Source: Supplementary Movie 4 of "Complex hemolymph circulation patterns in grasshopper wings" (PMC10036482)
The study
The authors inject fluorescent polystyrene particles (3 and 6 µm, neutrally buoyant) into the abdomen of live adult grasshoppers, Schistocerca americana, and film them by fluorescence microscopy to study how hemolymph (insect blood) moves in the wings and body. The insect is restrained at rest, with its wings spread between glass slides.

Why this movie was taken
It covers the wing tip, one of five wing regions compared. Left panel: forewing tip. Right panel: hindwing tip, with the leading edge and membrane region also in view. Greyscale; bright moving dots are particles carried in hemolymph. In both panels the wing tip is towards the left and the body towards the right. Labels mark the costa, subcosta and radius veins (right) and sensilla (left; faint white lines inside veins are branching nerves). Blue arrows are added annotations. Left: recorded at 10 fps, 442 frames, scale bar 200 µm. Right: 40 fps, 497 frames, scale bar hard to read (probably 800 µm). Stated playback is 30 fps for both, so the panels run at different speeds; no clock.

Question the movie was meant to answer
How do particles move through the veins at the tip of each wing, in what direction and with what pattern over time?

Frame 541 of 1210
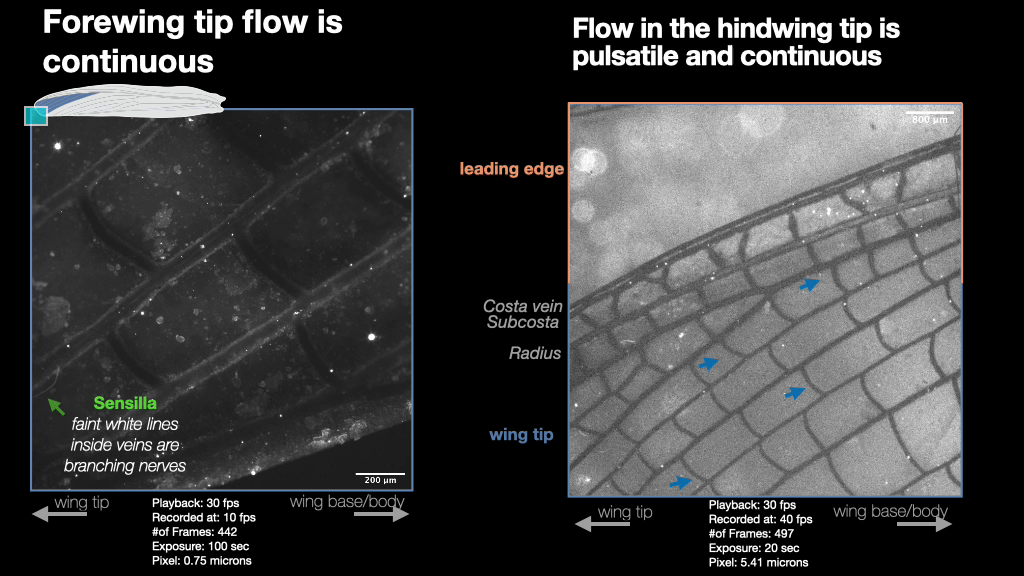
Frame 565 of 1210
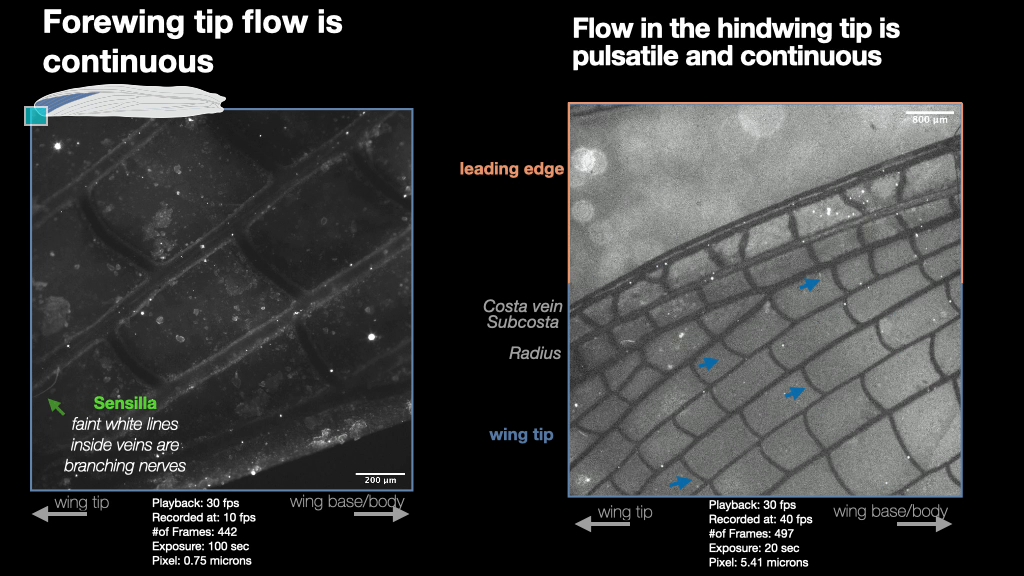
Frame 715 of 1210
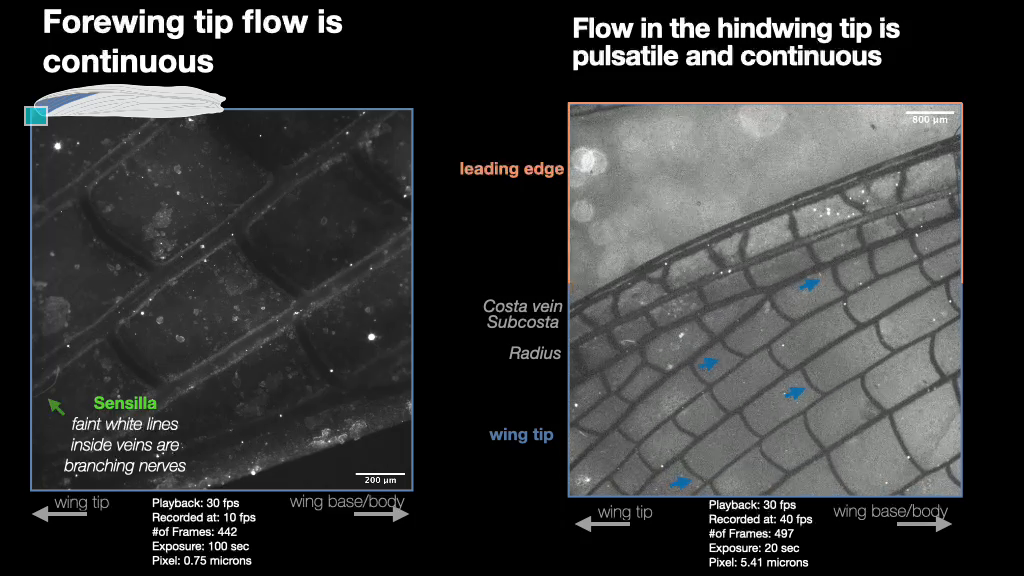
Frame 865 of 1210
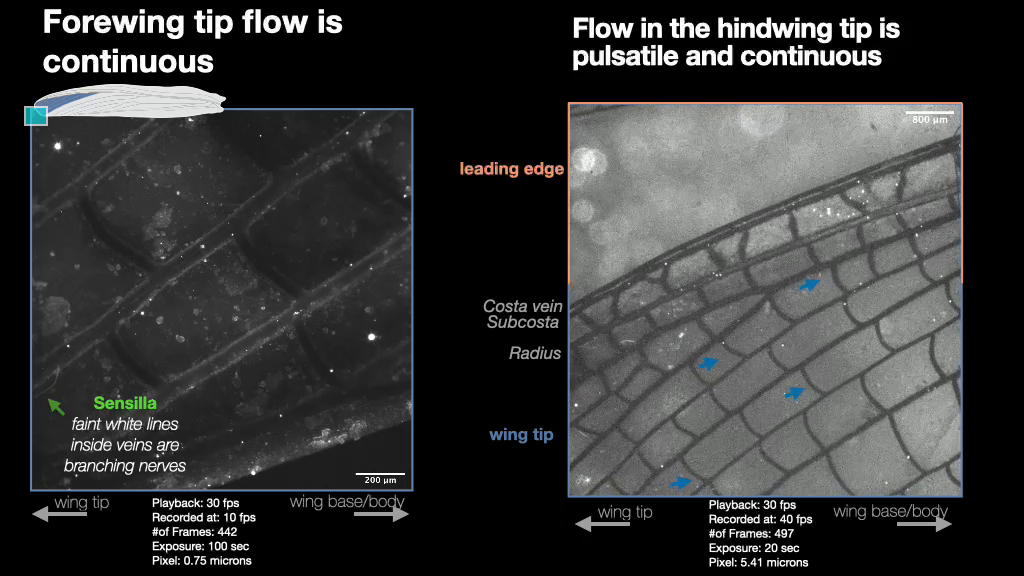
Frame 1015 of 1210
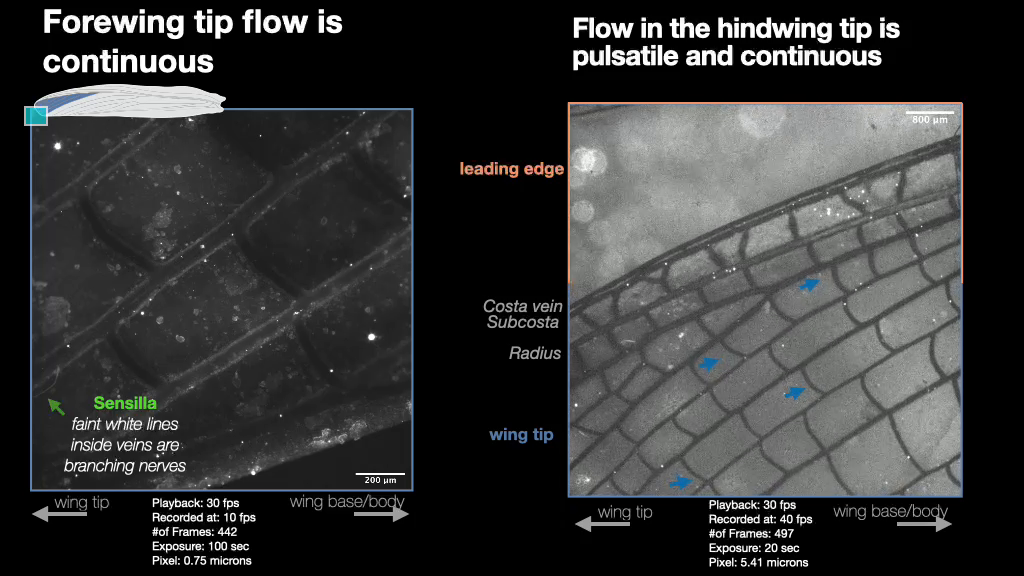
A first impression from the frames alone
The second vein's fast stroke goes to the body, but its net transport over one cycle is toward the tip. Seen: particles are thrown baseward in about 1 s, then drift tipward for several seconds at roughly 0.1 mm/s. One followed particle was about 0.4 mm nearer the tip at the second pulse than at the first. The marginal vein also steps tipward, so both leading-edge veins may supply the tip on balance, and the conspicuous baseward surge would be a transient rather than a return route. Judging direction from the fast phase alone would give the wrong sign. This rests on one particle and one cycle.

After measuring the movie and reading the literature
Wing blood surges bodyward, may creep back tipward
In the second vein behind the front edge of one grasshopper hindwing, blood is thrown towards the body in about a second at both pulses filmed and then drifts towards the tip, but whether it gains ground overall is unsettled: over the single full cycle, three of five particles ended nearer the tip and two nearer the body.

The claim that matters, net transport towards the tip, is not settled. It needs averages over many pulse cycles and a mass balance with neighbouring veins. Neither can be run: the clip holds one full cycle and the inner veins too few moving particles. Over that cycle three of five particles in the second vein ended nearer the tip and two nearer the body.

The motion itself is real. At both of two pulses, near frames 605 and 946, particles in the second vein are thrown towards the body and then drift towards the tip. Stuck particles hold position, so the wing is not moving. The clearest particle goes baseward about 0.5 mm in 1 s, drifts tipward 0.97 mm over about 7 s, and ends 0.45 mm nearer the tip; onset-to-onset and peak-to-peak measures agree. The frame-rate and exposure labels disagree, so speeds are uncertain by up to about 1.6-fold; directions are not.

Other particles weaken the case. A cluster of three advanced only 0.09 mm on average: two moved 0.23-0.30 mm tipward while the third sat still and ended baseward. At a matched phase after the second pulse the cluster shows almost no step. Another, if its identity holds, ended 0.34 mm nearer the body after lying still at a junction for about 180 frames. Calling these two stuck is reasonable, and the authors also excluded stuck particles, but here it was done after the fact. One more appears to have left through a cross vein.

The firmer feature is opposition between neighbours. In the marginal vein five of five tracked strokes go tipward at the same two pulses when the second vein surges baseward, and in four cross veins particles move from the leading side down the chord. The pulse may enter along the margin and push the second vein's fluid back; that cause is inferred and untested.

None of three other movies repeats the pattern. In the forewing the second vein's fast stroke is tipward. In the hindwing membrane, costa and subcosta particles travel mainly baseward, against saying both veins always supply the tip.

The source paper, the nearest known work, draws a tipward arrow on this very vein (Fig. 3d-viii), lists the subcosta among inflow veins, and states for the forewing that back-and-forth flow proceeds to the tip. I found no report that the fast stroke here is the backward one, nor any signed net displacement; its speeds are unsigned. Figs 1, 2 and 5 were not opened. What remains new is a detail of stroke direction from two pulses in one wing.

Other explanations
1. Zero-net sloshing, with the step coming from unequal pulses or choice of phase: about 30%. For: the cluster at matched phase is about 0; the five-particle mean is only about -5 px; D returns to its start after the second stroke. Against: D's net is similar onset to onset (-27 px) and peak to peak (-31 px).
2. Particle effects (wall contact, sticking, streamline changes) rather than fluid transport, as a substantial contributor and not exclusive of the others: about 35%. For: neighbours moved 20 to 65 px in the same stroke and some sat still for seconds. Against: D moves smoothly throughout.
3. Net baseward return through the subcosta: about 10%. For: E and the stationary cluster member, and baseward travel in Supp. Movie 3. Against: both particles were motionless for long periods; D and the mobile cluster particles went tipward.
4. Wing drift, splice or repeated frames: under 2%; static dots are steady and every kept live frame changes.

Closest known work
PMC10036482 (source, opened) is the nearest: same animal, same field, and the same conclusion that leading-edge veins supply the tip on balance with back-and-forth motion. It describes forward pulses with shorter reversals, the reverse of what this vein does. Left as new: only the direction of the fast stroke in the hindwing-tip subcosta and its opposition to the costa. PMC8444497 (passages opened): tidal, oscillatory wing-vein flow in Lepidoptera driven by tracheae; no net drift per vein in grasshoppers. PMC11352024 (passages opened): hydraulic model of stationary circulation in fly wings; no pulsatile reversal seen in the passages read. Chintapalli and Hillyer 2016 (mosquito wing circulation) was seen only as a citation and not opened.

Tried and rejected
Could not be run: averaging over many cycles (one complete cycle exists) and mass balance, because kymographs of the radius and inner long veins held too few moving particles; cross veins could be read. Whole-field dot detection was too noisy to link automatically (862 candidates per frame), so tracks use vein kymographs with hand-placed waypoints and nearest or brightest peaks. Supp. Movie 3 left gave no usable subcosta track. Came out against the claim: matched-phase cluster comparison (about 0), E and the stationary cluster member (baseward), and Supp. Movie 3 right (baseward).

